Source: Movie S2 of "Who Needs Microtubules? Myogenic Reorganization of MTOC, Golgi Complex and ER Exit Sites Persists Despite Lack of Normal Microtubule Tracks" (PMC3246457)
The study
The authors use the mouse skeletal muscle cell line C2, which differentiates in culture from single myoblasts into multinucleated myotubes. They study how the centrosome, microtubules, Golgi complex and ER exit sites are arranged during this change, using microtubule-altering drugs, fixed-cell staining and live imaging.

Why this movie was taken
Earlier work had examined where myotube microtubules start only during regrowth after complete depolymerization, and the dense network makes single microtubules hard to trace. Here part of a living myotube, not treated with microtubule drugs, expresses EB3-GFP, a tagged protein that binds the plus ends of microtubules and appears as moving puncta. Single grey-scale view, EB3-GFP bright. Cells were transfected one day after plating and differentiated cells imaged after two days in fusion medium, at 37°C on a confocal microscope (63× objective), one frame per second; images were Kalman filtered. The printed clock runs from 0 to 498 s. No scale bar is shown.

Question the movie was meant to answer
Where do EB3-GFP puncta first appear in an undisturbed myotube, and in which directions do they move?

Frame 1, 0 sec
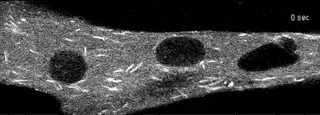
This stretch of myotube is a shared cytoplasm built by myoblast fusion, with at least three nuclei visible as dark ovals because EB3-GFP stays out of them; a smaller dark body beside the tapered nucleus may be another nucleus or an organelle. EB3 binds the GTP-rich cap of a growing microtubule and falls off as the lattice ages or the end stops growing, so each bright dash marks a polymerizing plus end, while the diffuse haze is mostly unbound protein. In myoblasts, as in most proliferating cells, microtubules grow mainly from a centrosome. Other work shows that differentiating muscle moves nucleating proteins to the nuclear envelope and to other sites, including Golgi elements. The movie asks where growth starts when the network has not first been dismantled.

At the outset many microtubules are already growing throughout the cytoplasm, with no single aster dominating. Most dashes lie roughly along the myotube's long axis, especially in the narrow strips between nuclei and cell edge, while orientations are more mixed in the broader end. Several touch nuclear rims, and a compact bright cluster sits near the cell margin between the middle and tapered nuclei, possibly a nucleation site. One frame shows axis, not direction or origin; Kalman averaging may also lengthen the comets.

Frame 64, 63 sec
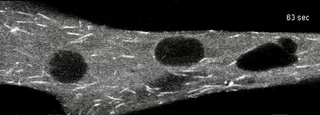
The myotube keeps replacing its growing plus ends: over this minute the EB3-GFP dashes change almost completely while the nuclei hardly move, as expected when each end grows for only seconds to tens of seconds before pausing, shrinking or leaving the focal plane. Where ends can be followed, most travel along the long axis, about twice as many toward the broad end as toward the narrow end, at roughly one middle-nucleus length per minute.

The clearest possible envelope start is on the round nucleus. From about 15 s a dash lies over its upper face, then lengthens across the rim and out into the broad end for some 45 s. It may have begun on the envelope, or have grown up from beneath and entered focus.

Two bright spots hold their places. The one in the broad end sends ends away in the first 10 s, but at 25–45 s an end grows into it and past it, and by 61 s the microtubule from the round nucleus reaches it. The star at 63 s therefore includes arrivals and is weak evidence for nucleation. The marginal cluster also persists, so it is not itself a travelling plus end.

Beside the round nucleus's lower rim at 25–35 s, two dashes grow outward while others grow in to the rim, including the streak touching it at 42 s. Rim contacts here are mixed.

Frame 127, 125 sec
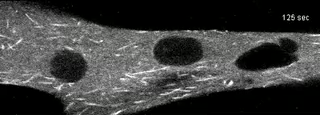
The myotube's growing ends now show that touching a nucleus often means arriving at it. A spot on the middle nucleus's rim, at the pole facing the round nucleus, is bright from about 65 to 92 s and fades by about 105 s. The dashes beside it do not leave it: one grows in to the rim from about 70 to 82 s, and another just above follows the same course from 80 to 92 s. The spot is therefore better explained by ends captured or turning along the envelope, although a few local starts cannot be excluded. Only after about 101 s does an end grow the other way, from this pole out toward the round nucleus, a possible envelope start or an end emerging over the nuclear surface. The star in the broad end weakens to a faint spot that stays put.

From about 94 s, growing ends become dense below the middle nucleus, most of them running toward the broad end. They cross a blurred dark body, probably a nucleus out of focus, so focal drift may add to the increase. Beside it, dashes meet at a point that holds from 115 to 125 s; ends leave this neighbourhood in both axial directions, so either a cytoplasmic nucleation site or crossing microtubules fits. The marginal cluster persists without clearly emitting comets, which makes an EB3-rich aggregate more plausible.

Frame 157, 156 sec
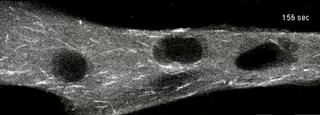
The myotube continues to grow microtubules close to its nuclei, now most clearly in the cytoplasm between the middle nucleus and the blurred body below it. From about 126 s a small branched group of EB3-GFP dashes sits there, off that nucleus's lower rim, and by about 137 s one arm has lengthened up to the rim, so this contact is an arrival. By 141 s the group has given way to crossing dashes, and by 146–151 s other growing ends lie along the rim itself. The branched group may be a brief cytoplasmic nucleation site, but most ends that can be followed here come from beyond the nucleus and run along its underside toward the broad end. They look more like microtubules passing one another and bending around the nucleus.

At the round nucleus's upper rim, a short dash standing nearly perpendicular grows down from about 126 s, touches the rim by about 136 s and fades by about 148 s. It arrives at the rim rather than leaving it, so rim contact alone does not show origin.

By 156 s the focal plane has shifted: nuclear edges blur, the marginal cluster dims and the lower dark body sharpens, supporting its being another nucleus. The broad glow under the middle nucleus is therefore not clearly a nucleation burst.

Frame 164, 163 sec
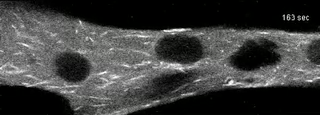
Microtubule growth continues throughout this stretch of myotube, but most of the abrupt change reflects a shift in the plane being sampled. Within about 4 s the middle nucleus loses its paler lobe and becomes a clean oval, the tapered nucleus becomes broader and notched, and another nucleus appears farther along the myotube. Such coordinated changes are too fast for nuclear migration. EB3-GFP dashes that appear or vanish now, including the straight one lying across the tapered nucleus's edge until about 158 s, therefore cannot be read as starts or ends of growth.

The new plane still shows EB3-GFP concentrated along the middle nucleus's lower rim, so the enrichment there spans some depth. Its streaks mostly run along the rim, which fits microtubules guided past the nucleus as well as nucleation nearby. The marginal cluster brightens again beside small dark bodies, so its earlier dimming was probably focal. A small angled group of dashes emerges in the broad end by 161 s, a possible nucleation site.

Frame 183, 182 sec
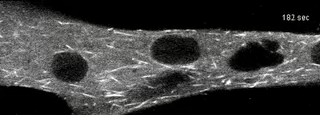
Microtubules near the middle nucleus now show direction as well as axis. A bright EB3-GFP streak just off its lower rim extends toward the broad end from about 170 to 182 s, farther than the nuclei shift, so its leading tip is probably growing away from the nucleus. Its rear stays bright, so it may hold several plus ends in a bundle, or some EB3-GFP on the older lattice. At 180–182 s a forked pair appears beside it and lengthens the same way, possibly a new start close to the envelope.

Other ends appear to run the opposite way: a thin curved line reaches this nucleus and bends along its lower rim, supporting guidance past the nucleus. Rim enrichment therefore mixes passing microtubules with possible local nucleation. Parallel streaks also gather in the broad end beside the lower dark body.

The tapered nucleus's newly separated lobe suggests the focal plane is still drifting, so appearances alone remain weak evidence for nucleation.

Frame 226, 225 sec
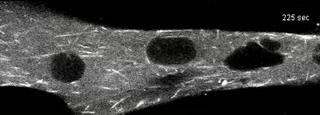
The myotube keeps growing microtubules in both directions along its axis, with more heading for the broad end than for the narrow end, and their origins remain scattered. The streak that left the middle nucleus now lies progressively nearer the round nucleus, its trailing part lost by 189 s and only short dashes remaining by about 195 s. This supports growth away from the middle nucleus, with EB3-GFP leaving the older lattice.

Between these nuclei, a chevron at 218 s looks like a two-armed nucleation site, but one slanted arm was already there at 211 s, growing toward the broad end from deeper in the cytoplasm, and the figure becomes a cross by 225 s as it passes an axial microtubule. Crossing explains it better.

Paired dashes near the round nucleus at 218–225 s are ends that began farther toward the middle nucleus and run past its upper side, so they are not envelope starts. EB3-GFP also marks the middle nucleus's near pole at 225 s, either a start or a passing end. A thin line in the tapered nucleus's cleft from 211 s suggests that cytoplasm, and probably a microtubule, enters it. The marginal cluster persists without a clear aster, still favouring an aggregate.

Since the focus change, the middle and tapered nuclei and the marginal cluster have been sliding together toward the round nucleus. The middle nucleus covers about a tenth of its length over this interval.

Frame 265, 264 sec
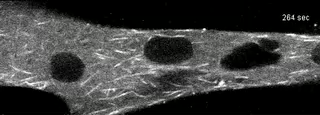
The myotube now gives its clearest evidence of nucleation in open cytoplasm. Between the round and middle nuclei, near the earlier cross, short EB3-GFP dashes cluster at 238 s and by 244 s form a chevron, two arms pointing toward the round nucleus and one away. By 251–258 s the arms have moved apart while the apex dims, and one arm's tip travels almost half a middle-nucleus length toward the broad end by 260 s. Diverging plus ends fit a brief, non-centrosomal nucleation site, perhaps a Golgi element, which is unlabelled here; crossing microtubules would not readily leave an empty centre. The nuclei stay in similar focus, which strengthens this reading.

A forked group nearer the middle nucleus at 232 s extends an arm that grows to its rim by about 240–245 s, so this rim contact is an arrival. The mark at that nucleus's pole instead lengthens along the rim and past it, either an envelope start or guided growth. From about 233 s, another end emerges from beneath this nucleus and grows toward the round one, and other ends come along its underside from beyond, so emergence from under a nucleus does not show a start there. Growth directions are mixed but unequal: about three-quarters of the axial ends head for the broad end.

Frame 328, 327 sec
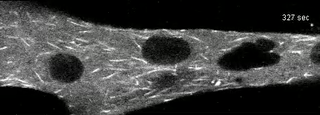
The myotube adds further short-lived candidates for non-centrosomal microtubule starts, now also between the middle and tapered nuclei. There, one EB3-GFP dash touches the middle nucleus's rim at 285 s, and by 290–295 s it is part of a small fork whose vertex lies on the rim. The vertex then slides along the rim toward the broad end until about 303 s, as converging ends guided by the envelope would, while a separate arm lengthens outward into the cytoplasm from about 295 s. The fork therefore mixes arriving ends with at most one possible envelope start.

At about 316 s short dashes surround a small clear spot just beyond this nucleus, and by 327 s the group is mostly axial streaks, with another slanted end nearby. This may be a brief cytoplasmic site, but it is less convincing than the earlier chevron because the arms cannot be followed outward.

A cross-shaped or starlike group between the round and lower nuclei stays near one place from 274 to 295 s, then disperses; repeated crossings could also produce it. Along the tapered nucleus's upper edge, streaks recur from 295 s, probably microtubules guided by the envelope.

The marginal cluster is now resolved as compact bodies that persist without a clear aster, further favouring aggregates. The lower nucleus sharpens slightly, so the focal plane probably still drifts.

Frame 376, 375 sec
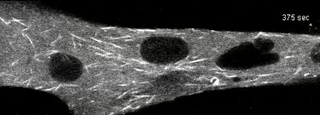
The myotube opens another short-lived candidate for non-centrosomal nucleation, in open cytoplasm between the round, middle and lower nuclei. A bent EB3-GFP dash at 343 s, whose new arm grows down from the rear of an axial streak, is followed by a compact branched group beside a small dark spot at 351 s. The group stays in place while one arm extends toward the middle nucleus by 359–367 s, and a streak on its other side lengthens toward the round nucleus. By 375 s it has dispersed. Fixed position with growth both ways favours a brief site, perhaps on an unlabelled organelle, though crossing microtubules could contribute.

Slanted ends near the middle nucleus's lower pole shift toward the broad end from 359 s, leaving parallel streaks by 375 s. At least one can be followed from beneath the nucleus, so emerging ends explain part of them. A dash recurs at this nucleus's upper rim, around 322–330 s and again at 346–359 s; each time the bright tip ends up at the rim, and the first bends along it. These are repeated arrivals on a similar path, suggesting a shared track rather than a reused start site.

A streak within the round nucleus's outline at 367 s probably marks a microtubule passing over or under it. The marginal cluster looks ring-like at 375 s, still without an aster.

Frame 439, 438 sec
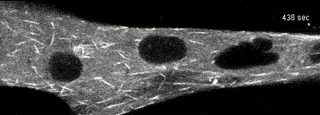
The myotube's growing ends now gather in a compact cluster just off the round nucleus. Separate EB3-GFP dashes lie there at 428 s, and by 438 s many short ones at mixed angles form a grid. Parallel axial ends growing in from the direction of the middle nucleus make up much of it, crossed by short transverse ones, and the brightest part is the edge beside the round nucleus. Convergence and crossing can therefore account for much of this cluster; a local nucleation burst, perhaps on an unlabelled organelle, may add to it. Outward growth has not been seen, and the focal plane may have shifted, because the lower dark body is fainter.

Farther toward the middle nucleus, a fork opens toward that nucleus at 395 s, and a larger cross occupies nearby cytoplasm at 406 s. Ends already growing both ways through this region, including one followed from below the middle nucleus since before 375 s, favour crossing microtubules. Dashes touch the round nucleus's facing rim at 385, 406 and 417 s. The second, a long curve, grows in from the cytoplasm, reaches the rim by about 408 s and bends along it, so this contact is an arrival guided by the envelope, and the last is its remnant.

By 438 s, growth between these nuclei is sparser and less axial, while long axial streaks persist below the middle nucleus, where the myotube narrows. Over the whole interval nearly three times as many axial ends head for the broad end as for the narrow end.

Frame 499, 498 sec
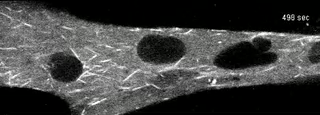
The myotube ends the recording with growing ends converging on the round nucleus's rim facing the middle nucleus. The compact cluster beside that nucleus is mostly gone by 448 s, leaving a bright patch and a long arched EB3-GFP line toward the middle nucleus. The arch is not outgrowth from the cluster: it is assembled from separate ends, most of them growing toward the round nucleus, that line up by about 446 s and are a cross by 458 s. The earlier cluster therefore gains no support as a nucleation burst.

By 458–468 s most ends between these nuclei are axial again. A small angular group lies just off the facing rim at 478 s, slanted streaks meet the rim at 488 s, and several seem to radiate from it at 498 s. Followed in time, most of these streaks grow toward the rim or along it, and only about one grows away. The radial look therefore comes mainly from arrivals caught or guided by the envelope. The angular group could still be a brief site beside the nucleus, and the streak grazing the upper rim looks tangential, as if guided past.

The marginal cluster persists to the end. A slanted streak beside it at 468–478 s is isolated, so an aggregate remains the better reading. Overall, this stretch shows scattered candidate starts and growth both ways with a clear bias toward the broad end, without a dominant centrosome-like aster.

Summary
This stretch of myotube maintains a microtubule network around several nuclei in shared cytoplasm. EB3-GFP marks growing plus ends, which were already widespread at 0 s and almost completely replaced within a minute. Other work shows that differentiating muscle moves microtubule nucleation from the centrosome to nuclear envelopes and Golgi elements (PMC5640514, PMC6759837). Here growth was mostly axial and unequal: of about 1,080 axial ends that could be followed, some 68% headed for the broad end, at about one middle-nucleus length per minute. Below the middle nucleus the bias was stronger (138 to 38), but along the upper margin by the tapered nucleus it reversed (73 to 28 toward the narrow end). Neighbouring microtubules thus had opposite polarity, as in myotube arrays where antiparallel bundling helps alignment (PMC4423121). Candidate starts were scattered and brief: the round nucleus's upper face from 15 s, and open cytoplasm at 238–258 s and 343–367 s. Many figures that looked like starts were arrivals or crossings, including the middle nucleus's rim at 70–92 s, the arch at 446 s and the round nucleus's rim at 478–498 s. Around 156–163 s the focal plane shifted. No centrosome-like aster dominated, unlike the lasting bright focus beside the nucleus in the study's myoblast movie, although one could lie outside this plane or region.

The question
The movie answers this partly. EB3-GFP puncta probably first appear at multiple sites, in cytoplasm and beside nuclei. The best cytoplasmic case is 238–258 s, when arms separate around a fading apex; 343–367 s is weaker. Envelope starts are supported by the end that grew out from over the round nucleus at 15–61 s, by one leaving the middle nucleus's pole from 101 s, and perhaps by one arm at 295 s. However, ends near nuclei grew inward at least as often as outward (87 against 69), so the movie shows no excess of starts at the envelope. Directions are clear: mostly axial, both ways, with a bias toward the broad end. Focal drift, crossings and ends entering the plane limit origins more than directions. Without Golgi or centrosome markers here, the movie cannot identify the nucleating structures; the study's Golgi-labelled myotube movie has Golgi elements both on nuclear rims and in cytoplasm, so both are plausible.

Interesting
1. The middle and tapered nuclei moved toward the nearly stationary round nucleus, and the marginal cluster shifted with them. The middle nucleus moved only about a twentieth of its length before 150 s but about two-fifths after the focus change, fastest at first. This could be local shortening or settling after a disturbance, cytoplasmic flow, or motor-driven transport. I am fairly sure of the movement, not its cause. Tracking nuclei, mitochondria and substrate marks, with and without kinesin-1 or dynein inhibition, would help.

2. The marginal cluster held EB3-GFP throughout without a clear aster. It may be an overexpression aggregate, a vesicle group or an inactive centrosomal remnant. Persistence is certain; identity is not. Endogenously tagged EB3, pericentrin and lysosome staining, and photobleaching to measure exchange could separate these.

3. The tapered nucleus was notched, with a small EB3-excluding body against it and a thin line in the cleft at 211–225 s. Microtubules might deform the envelope, or the body could be a micronucleus or vacuole. I have low confidence in deformation, since focus changed the outline. Three-dimensional imaging of DNA, lamin and microtubules, before and after nocodazole, would test it.

